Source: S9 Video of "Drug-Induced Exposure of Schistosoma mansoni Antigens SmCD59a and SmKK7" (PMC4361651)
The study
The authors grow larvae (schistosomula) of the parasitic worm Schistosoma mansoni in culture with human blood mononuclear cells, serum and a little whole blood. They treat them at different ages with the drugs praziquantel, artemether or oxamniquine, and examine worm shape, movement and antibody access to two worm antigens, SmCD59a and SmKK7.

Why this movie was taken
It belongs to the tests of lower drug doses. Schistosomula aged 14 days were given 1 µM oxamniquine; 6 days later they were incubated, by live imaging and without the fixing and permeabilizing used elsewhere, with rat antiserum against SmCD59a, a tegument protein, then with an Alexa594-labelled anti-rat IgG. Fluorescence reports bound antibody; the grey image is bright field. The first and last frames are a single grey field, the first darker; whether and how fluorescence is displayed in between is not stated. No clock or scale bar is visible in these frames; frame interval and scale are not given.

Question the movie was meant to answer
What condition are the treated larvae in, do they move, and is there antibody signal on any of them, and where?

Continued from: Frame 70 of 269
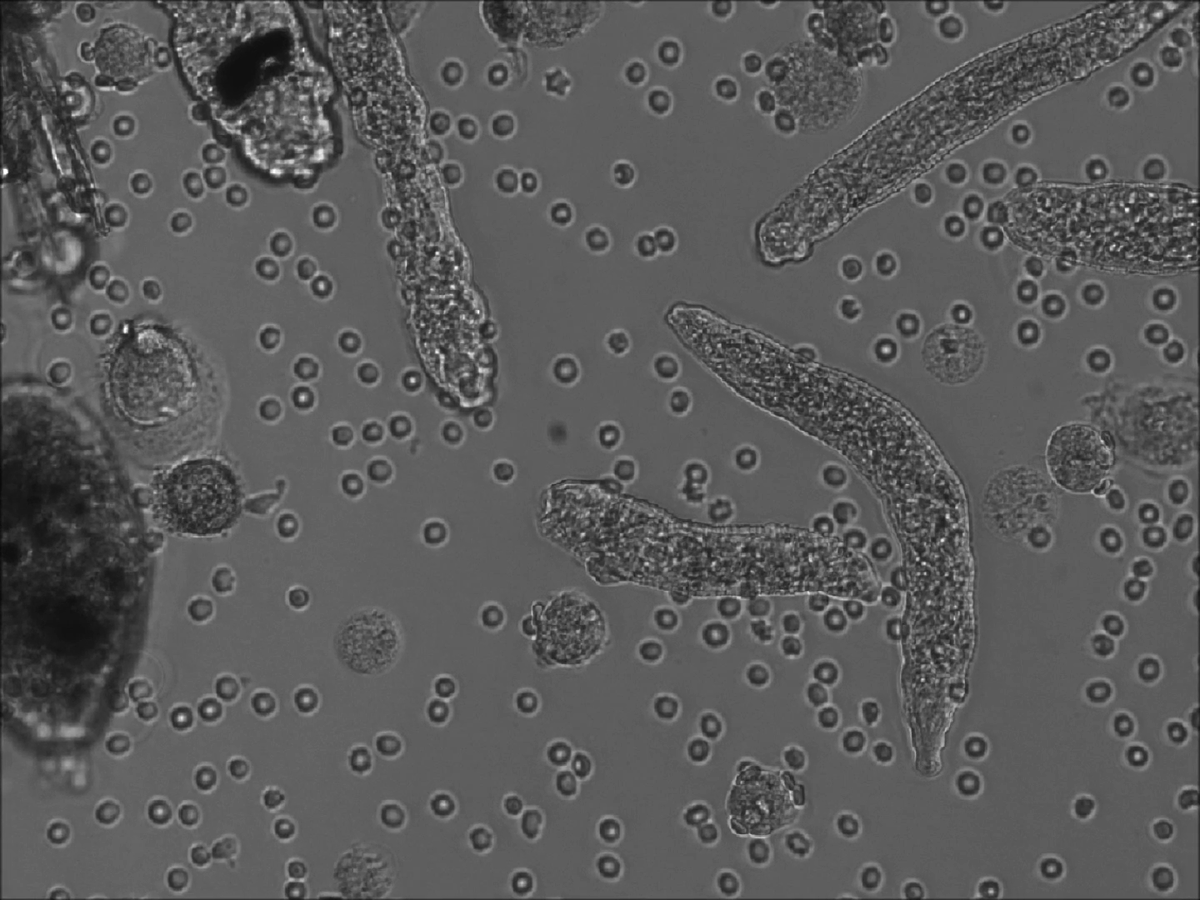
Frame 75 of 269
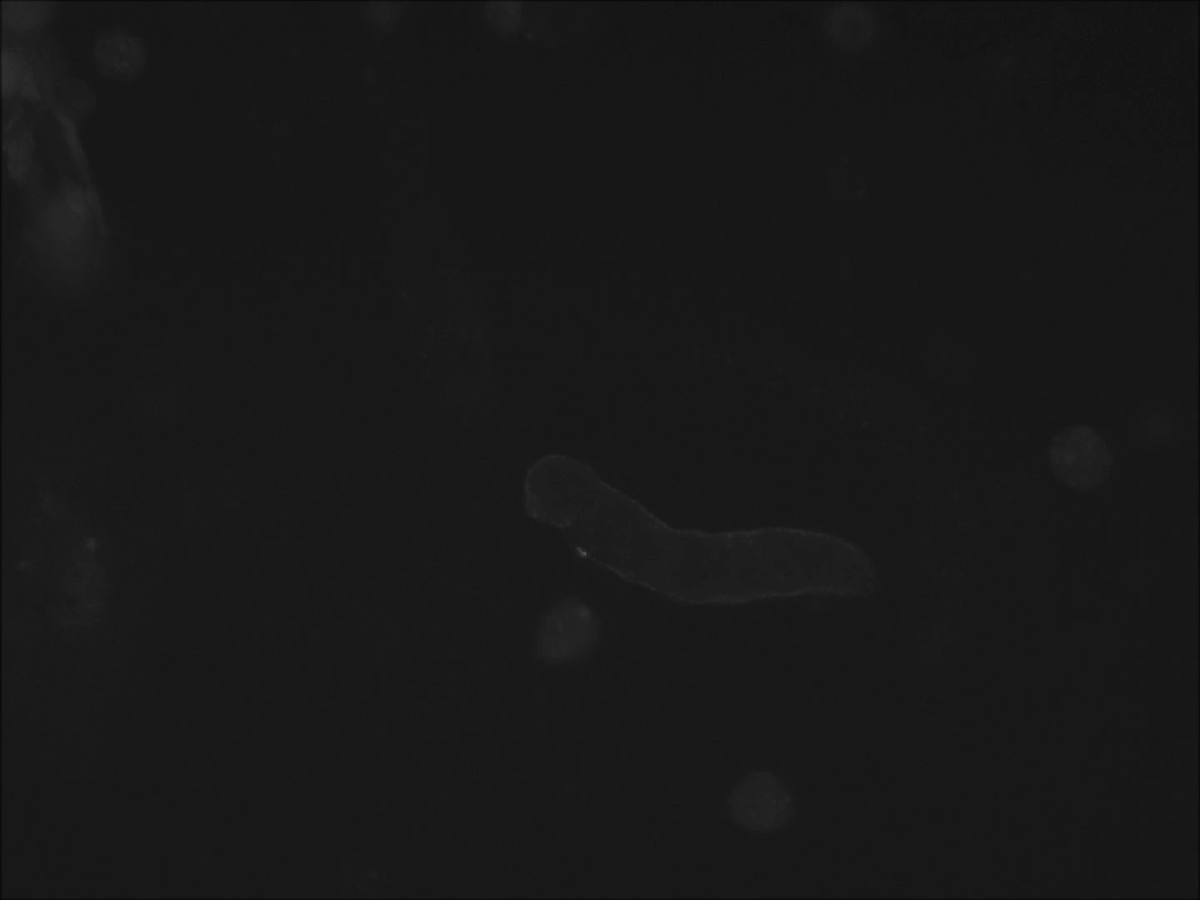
The shorter schistosomulum now shows antibody access to its surface: the view has switched to fluorescence, and a faint anti-SmCD59a signal traces its margin, with one brighter spot on the flank near its blunt end. A rim with a dimmer interior fits antibody bound at the tegument rather than flooding the body, perhaps because oxamniquine damage has exposed SmCD59a there. The bent larva has only faint scattered points, the slender larva beside the pigmented one a weak haze, and the pigmented larva nothing above background, so exposure differs between worms at the same dose.

The labelled larva is not the brightest object. A strand-like, refractile body at the edge, near the pigmented larva, is at least as bright; it may be a dead larva, cast material or a fibre, so its signal need not be specific. Patches on the large dark body are comparable with the labelled larva's interior, which would fit antibody in a damaged worm or autofluorescence.

The labelled larva's blunt end is rounder and lies at least one red-cell width beyond its bright-field position, while its other end and the round cells line up, so its posture has changed between the two exposures. Most sharply outlined leukocytes glow diffusely and paler ones hardly do, perhaps through Fc-receptor binding or autofluorescence, but the dark round cell and the probable macrophage beside the dark body barely glow.

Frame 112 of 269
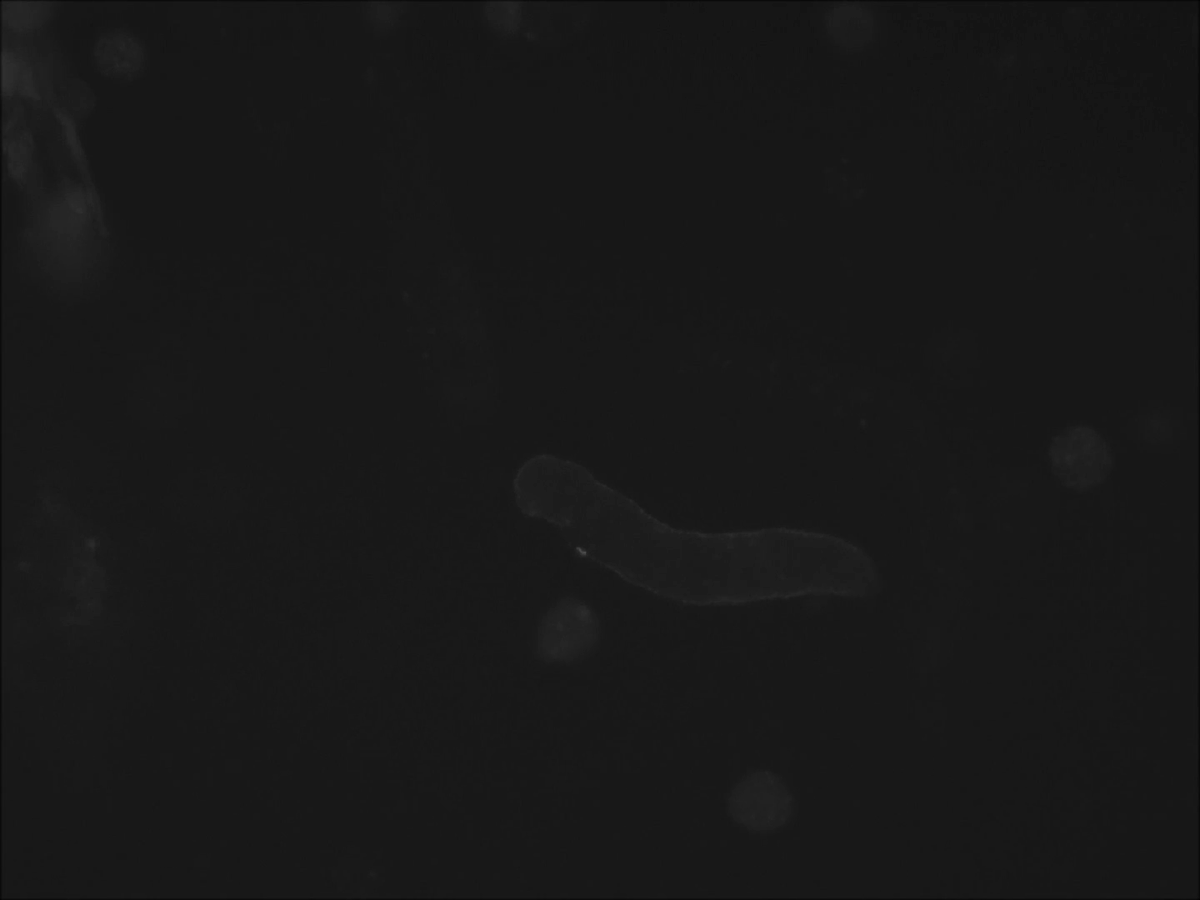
The antibody-labelled schistosomula is weakly motile. Its blunt end extends outward in small steps by about a seventh of a leukocyte's width, most of it early in the interval, while its opposite end shifts much less and the surrounding round cells stay in place. This local lengthening rules out drift of the whole worm or the field, and supports the earlier inference that the larva changed posture between exposures. Slow contraction of circular muscle, or relaxation of longitudinal muscle, at that end would probably produce it; passive relaxation of a failing body wall is less likely but possible, because no return stroke is seen.

The anti-SmCD59a signal remains a thin rim around a dimmer interior, with no clear gain or inward spread. Antibody can therefore reach the surface of a larva that is probably still alive. The bright flank spot does not follow the blunt end, so it may lie behind the moving region or be material stuck beside the worm. The other slender larvae remain nearly unlabelled, and the signals on the large dark body and on the strand-like body at the edge do not move.

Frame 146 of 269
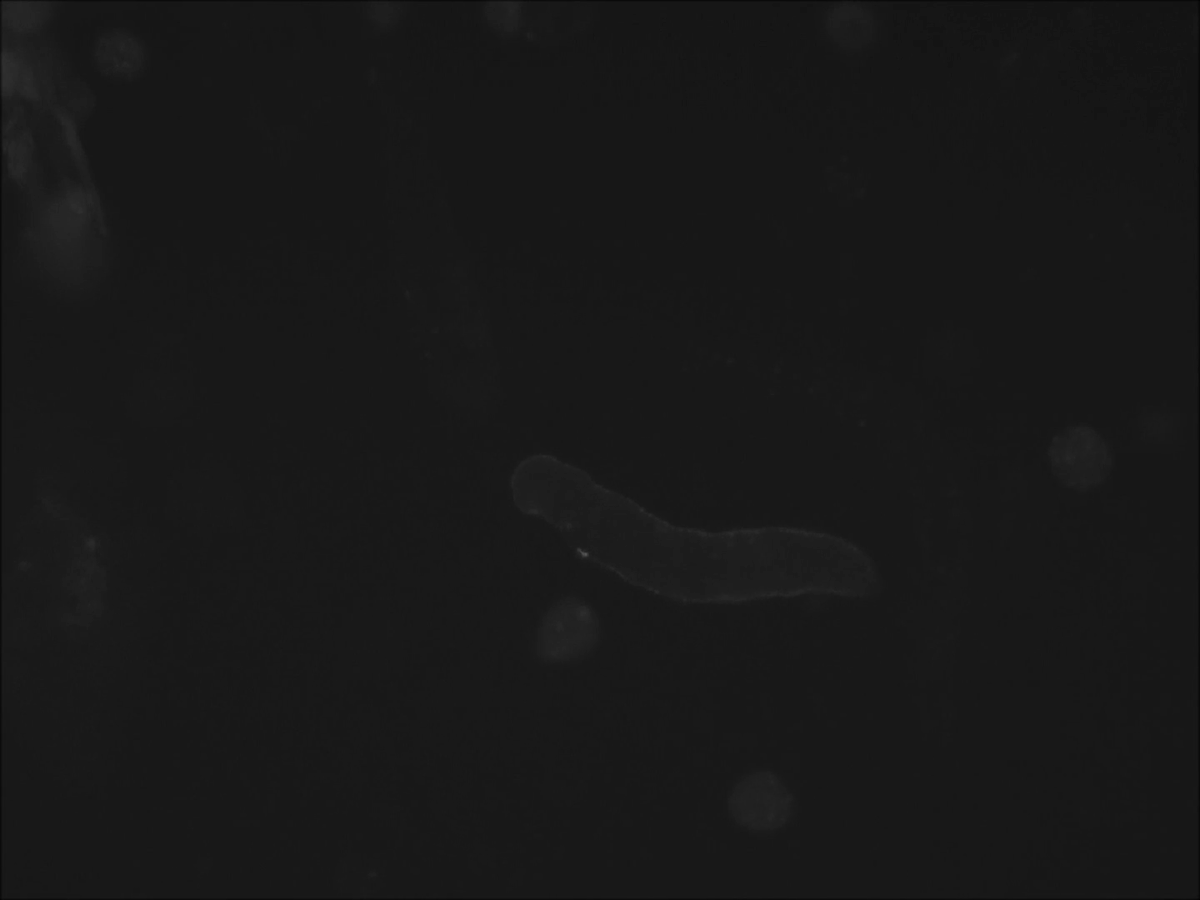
The antibody-labelled schistosomula completes its slow extension and then pauses: its blunt end gains about a fourteenth of a leukocyte's width early in this interval, then holds, with at most a trace of easing back at the end, while the neighbouring leukocytes stay put. The step continues the earlier movement, so weak muscle activity reaching a plateau and passive relaxation of the body wall both remain possible, and there is still no clear return stroke.

Anti-SmCD59a still outlines the tegument as a thin, uneven rim with small brighter points along the flanks, which would fit patchy antigen exposure or clustering by the bivalent antibodies. The interior does not fill, so there is no sign that the body wall is breaking open.

At least one nearly unlabelled worm also moves. The faint outline and points of the slender larva beside the pigmented one shift sideways by about a tenth to a seventh of a red-cell width, and the bent larva's points shift less. Since the leukocytes are fixed, this probably reflects slow movement in worms that carry little antibody. The large dark body does not move.

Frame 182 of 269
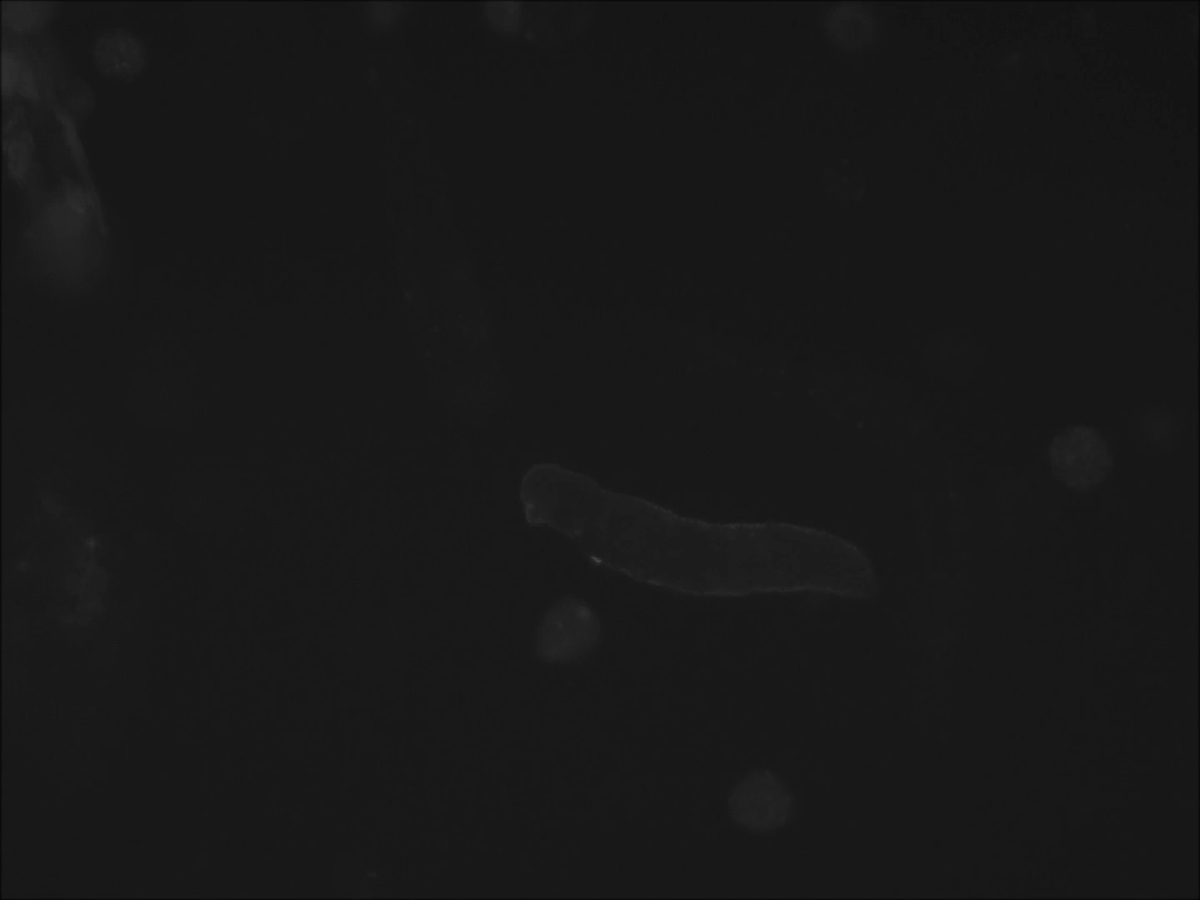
The antibody-labelled schistosomula is alive and makes an active contraction. Its blunt end first eases back very slowly, then withdraws by about an eighth of a leukocyte's width in one quick step and recovers only slightly afterwards, a total of about a sixth. The mid-body straightens in the same step, while the opposite end shifts little and the neighbouring leukocytes stay put. Longitudinal muscle shortening, stronger on one side, is the likely cause. This is the return stroke missing earlier, so passive relaxation alone no longer explains the movement.

As the blunt end retracts, one corner puckers into a small lip with a brighter anti-SmCD59a point. This may be the rim of the oral sucker, with folded tegument stacking the signal rather than new antibody binding. The bright flank spot shifts about a quarter of a leukocyte's width along with the body, so it is probably attached to the worm, contrary to my earlier suggestion that it might lie free beside it. The rim remains thin, so contraction does not visibly rupture the body wall. The bent larva's faint points shift by no more than about a tenth of a red-cell width, too little to show a stroke.

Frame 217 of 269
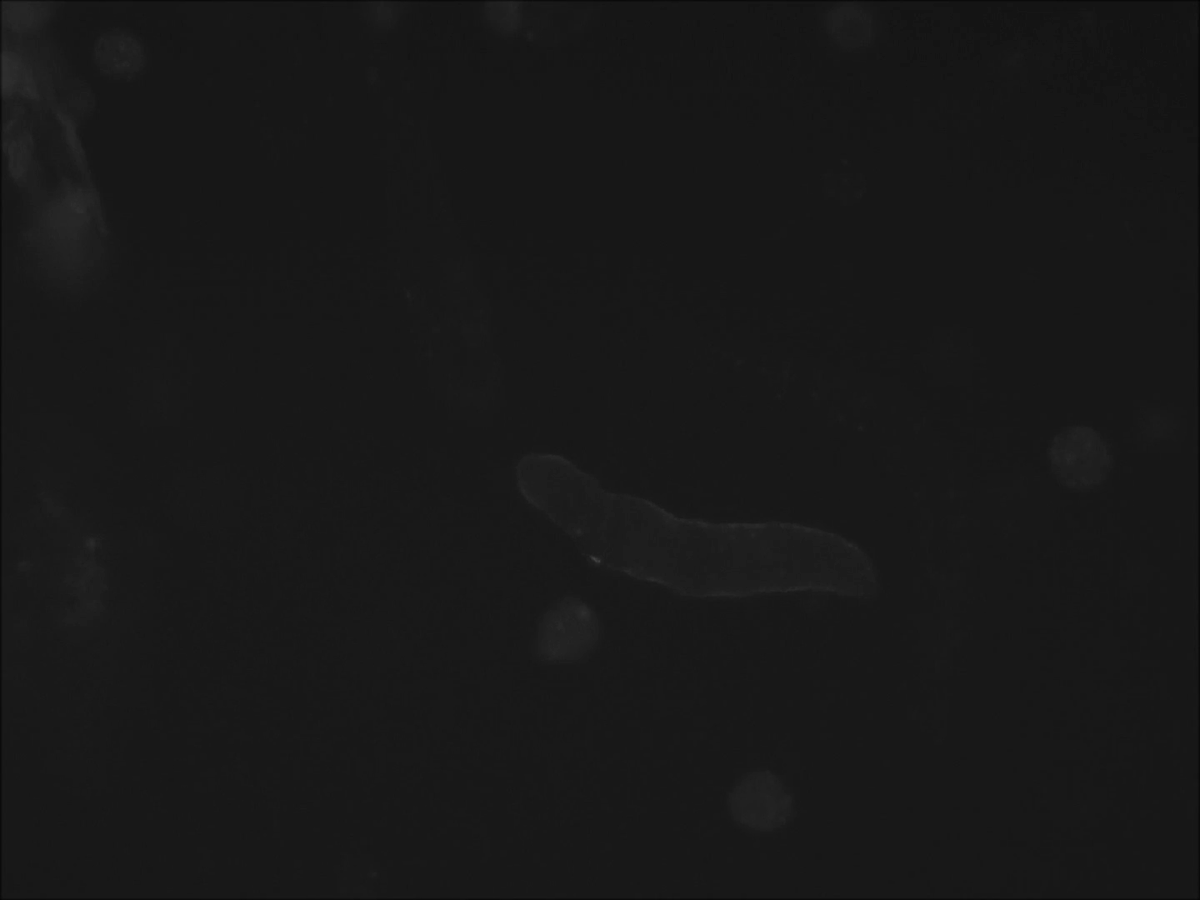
The antibody-labelled schistosomula is still actively moving its blunt end, now with a second extension followed by a sideways bend. The end pushes outward in steps by about a sixth of a leukocyte's width, recovering almost all the ground lost in the retraction. The puckered lip then opens and smooths away, and the end swings away from the lip side as an indentation deepens on the opposite margin. Such an ordered sequence would probably need circular muscle to lengthen the end and longitudinal muscle on the indented side to bend it. The mid-body and nearby leukocytes stay put, so this is local probing rather than crawling.

The brighter anti-SmCD59a point at the lip fades as the lip flattens, supporting folded tegument rather than new binding, although tilting out of focus could add to this. The flank spot stays fixed on the body, and the rim remains thin with a dimmer interior. Antibody access therefore coexists with working muscle and no visible rupture. The bent larva's faint points also shift, by about a tenth of a red-cell width, while the leukocytes do not, so that nearly unlabelled worm is probably moving slowly as well.

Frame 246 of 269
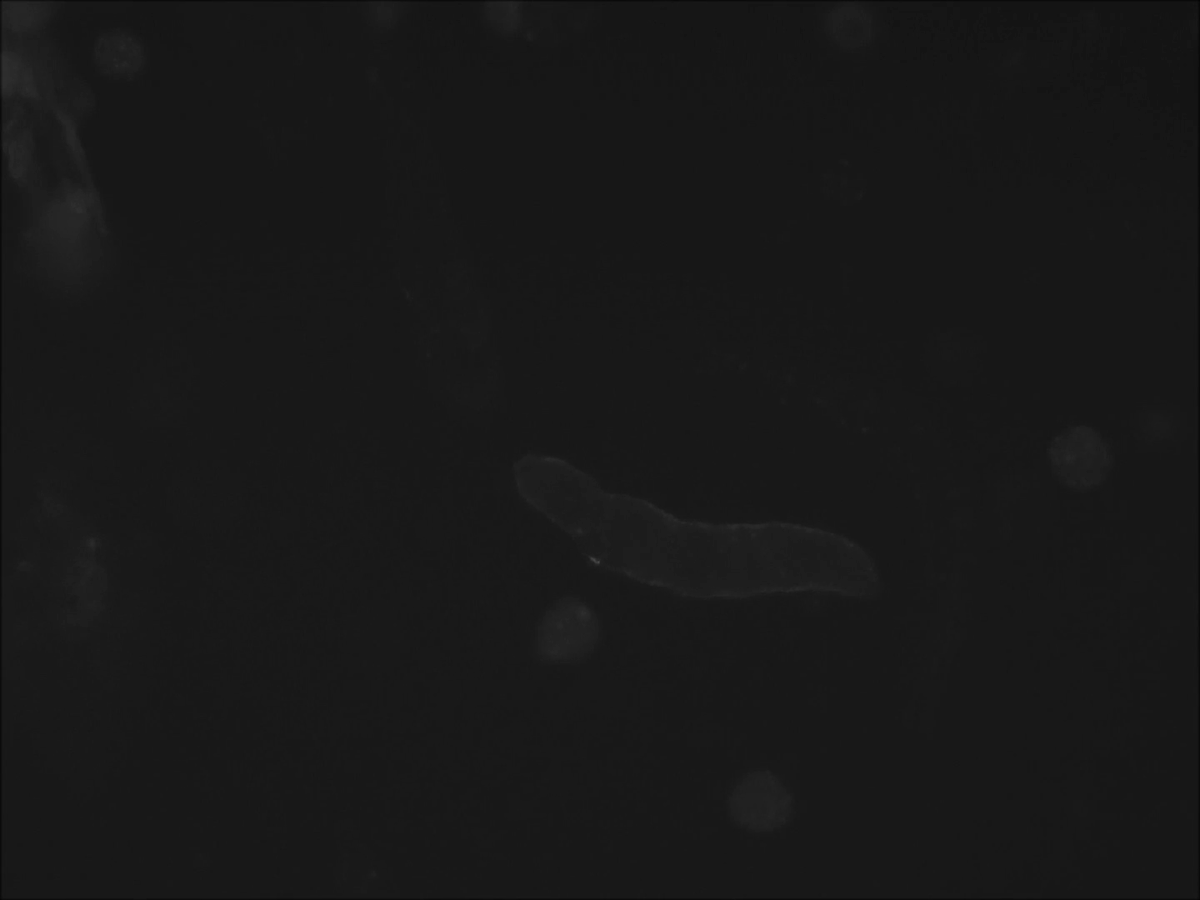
The antibody-labelled schistosomula pauses in its bent posture after the earlier probing. Its blunt end stays smooth and swung to the side, with the indentation still present, and any further outward creep late in the interval is only about a twenty-fifth of a leukocyte's width, too close to the limit of resolution to count as a new stroke. Having seen it contract and re-extend earlier, I read this as a pause between movements rather than the onset of paralysis.

The bent larva is now the one that moves more: the faint points on its arm shift together by about a fifth of a red-cell width, while points on a leukocyte stay fixed. A worm with almost no antibody signal is therefore also probably moving, in the same slow, local way, although the shift alone does not exclude passive bending.

Anti-SmCD59a remains a thin, uneven rim with a dimmer interior on the labelled larva, and the flank spot keeps its place on the body, so there is no visible sign of progressive antibody entry or body-wall rupture. The puckered lip and its brighter point have not returned. The nearby leukocytes do not approach the exposed surface, and the large dark body shows no change.

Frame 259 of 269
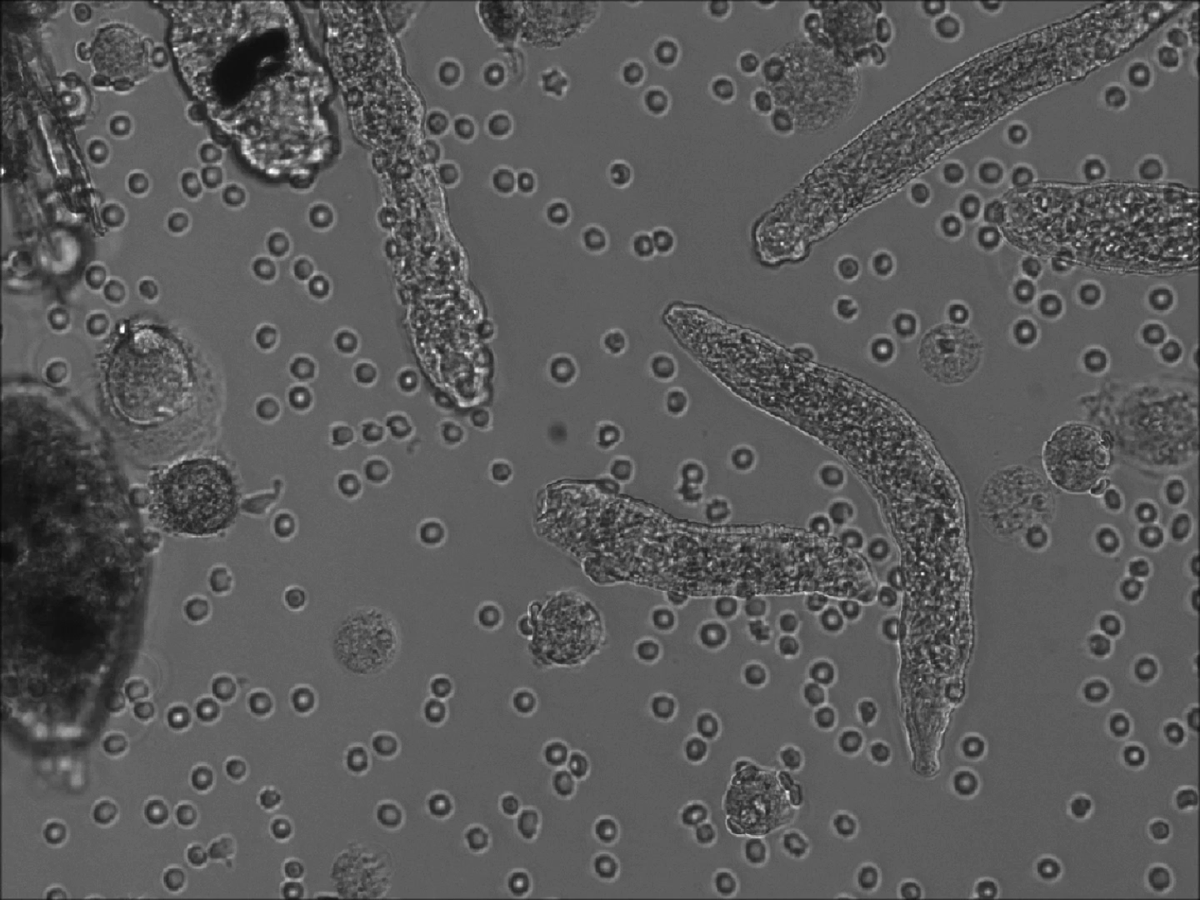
The antibody-labelled schistosomula has a shorter, broader front in the returning bright-field view than in the fluorescence: its blunt end lies roughly a third to half of a leukocyte's width further back, squarer and less bent. This should not be read as a new retraction, because the screen goes blank before the switch and no withdrawal is seen.

The neighbouring worms show where this view belongs. Relative to the leukocytes, the labelled larva's blunt end, the slender larva facing the bent larva's tip and the pigmented larva's gut mass each lie only one small further step along the paths they followed in the opening bright field, and the bent larva has hardly changed. All cells together have shifted by about a sixth of a red-cell width, so this is a new exposure and not a repeated picture. The bright-field views therefore probably form one continuous recording, with the fluorescence taken before or after it, so the real order of the two postures is unknown.

The anti-SmCD59a flank spot lies near an angular fold in this larva's margin, so folded tegument may contribute to it. The nearly unlabelled larvae look just as intact, so gross shape does not predict antibody access.

